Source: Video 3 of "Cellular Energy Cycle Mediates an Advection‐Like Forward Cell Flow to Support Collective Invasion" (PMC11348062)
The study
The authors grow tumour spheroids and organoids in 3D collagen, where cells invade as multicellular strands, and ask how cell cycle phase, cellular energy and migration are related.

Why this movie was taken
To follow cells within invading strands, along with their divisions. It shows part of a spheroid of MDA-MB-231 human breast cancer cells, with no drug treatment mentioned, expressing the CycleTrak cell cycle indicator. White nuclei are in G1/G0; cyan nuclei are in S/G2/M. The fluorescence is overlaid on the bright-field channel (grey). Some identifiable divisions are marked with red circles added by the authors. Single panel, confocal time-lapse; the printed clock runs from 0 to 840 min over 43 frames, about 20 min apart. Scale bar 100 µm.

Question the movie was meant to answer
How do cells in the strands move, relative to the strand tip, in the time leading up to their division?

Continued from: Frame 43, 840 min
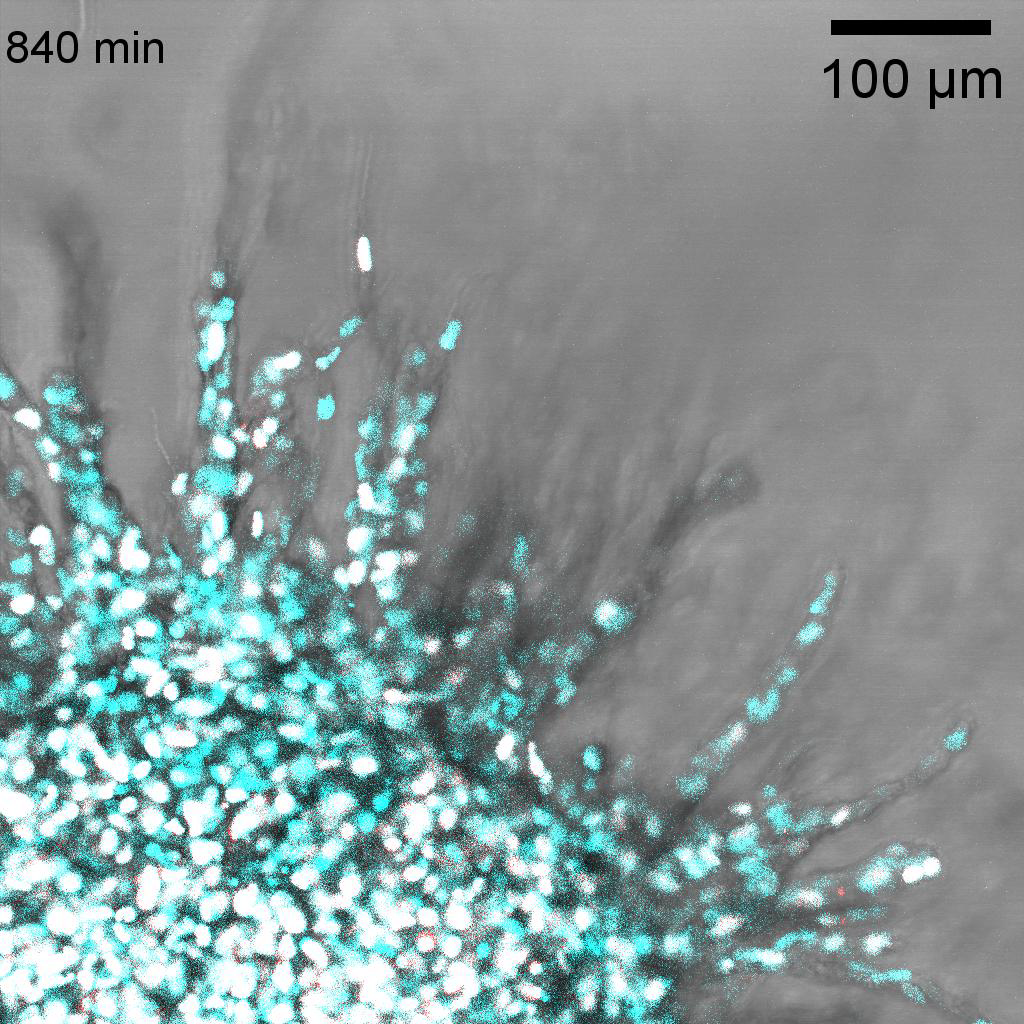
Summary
MDA-MB-231 cells invade collagen in strands whose fronts advance, slip back and change leaders. Cell bodies probably slide along tracks already opened in the matrix, while each cell runs its own cycle. At 0 min, G1/G0 and S/G2/M nuclei are mixed along the strands. The long flank strand's nuclei withdraw, partly recover by 220 min and retreat again by 320 min. An S/G2/M cell then takes its front by 340 min, G1/G0 cells lead around 540-680 min, and another S/G2/M cell takes over by 700 min. Despite this turnover, its front nucleus ends close to where the first one began. The adjacent strand, led by an S/G2/M nucleus, instead gains roughly 95 µm overall. In the rightmost upper strand, a G1/G0 cell gradually loses its G1 marker from about 560 min while climbing about 30 µm to the front, so S-phase entry does not stop migration. Circles mark five divisions: two at 240-280 min, then one each at 520-560, 600-640 and 740-780 min. Sister nuclei are resolved in four, each in the circle's last frame, and strands continue invading around them.

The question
The movie answers this partly. Four of the five marked divisions lie at or just behind a tip; one lies about 100-120 µm behind it (600-640 min). The best case for advance before division is the long flank strand: an S/G2/M nucleus probably climbs about 40 µm from 620 min, holds the tip from 700 min, is in metaphase at 760 min and has divided by 780 min. The interior mother also climbed about 40 µm, but at 320-420 min, and then held place for some three hours. The mother at 520-560 min, the cell just behind the adjacent strand's leader, crept up perhaps 15 µm beforehand. The leftmost tip's mother instead held its place or slipped back a little, and the fifth cannot be traced. Forward movement is also not exclusive to S/G2/M. The movie therefore supports tipward movement before division as a tendency, but few, selectively marked events cannot show a rule.

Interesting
1. The flank strand replaces its leaders without lasting nuclear advance. Holding the front may tire cells, or exchanges may follow from sliding in a narrow track; the last exchange owed more to the old leader's retreat than to the new one's advance. I am fairly confident of the stalled front, less of the identities. Single-cell barcoding colours with an energy sensor, plus tracking in premade channels, could separate these.

2. Two, later three, S/G2/M cells climb one thin strand with similar spacing, strongly from about 500 to 680 min, near a detached G1/G0 cell that advances about 45 µm from 260 to 840 min without a visible phase change. They may share ancestry or a phase-linked motility, and may reuse that cell's track. Their movement is clear, the cause a guess. Lineage tracing and laser ablation of the G1/G0 cell would test it.

3. In the flank strands, sisters separate roughly along the strand (560, 640 and 780 min), and at 760 min the metaphase plate lies across it; the front daughter then starts about 20 µm ahead of the plate. The leftmost pair is less aligned, in a broader strand. Confinement may orient the spindle and let division push a nucleus tipward. Confidence is moderate, given 20-min sampling. Faster imaging of histone and tubulin in channels of different widths would test it.

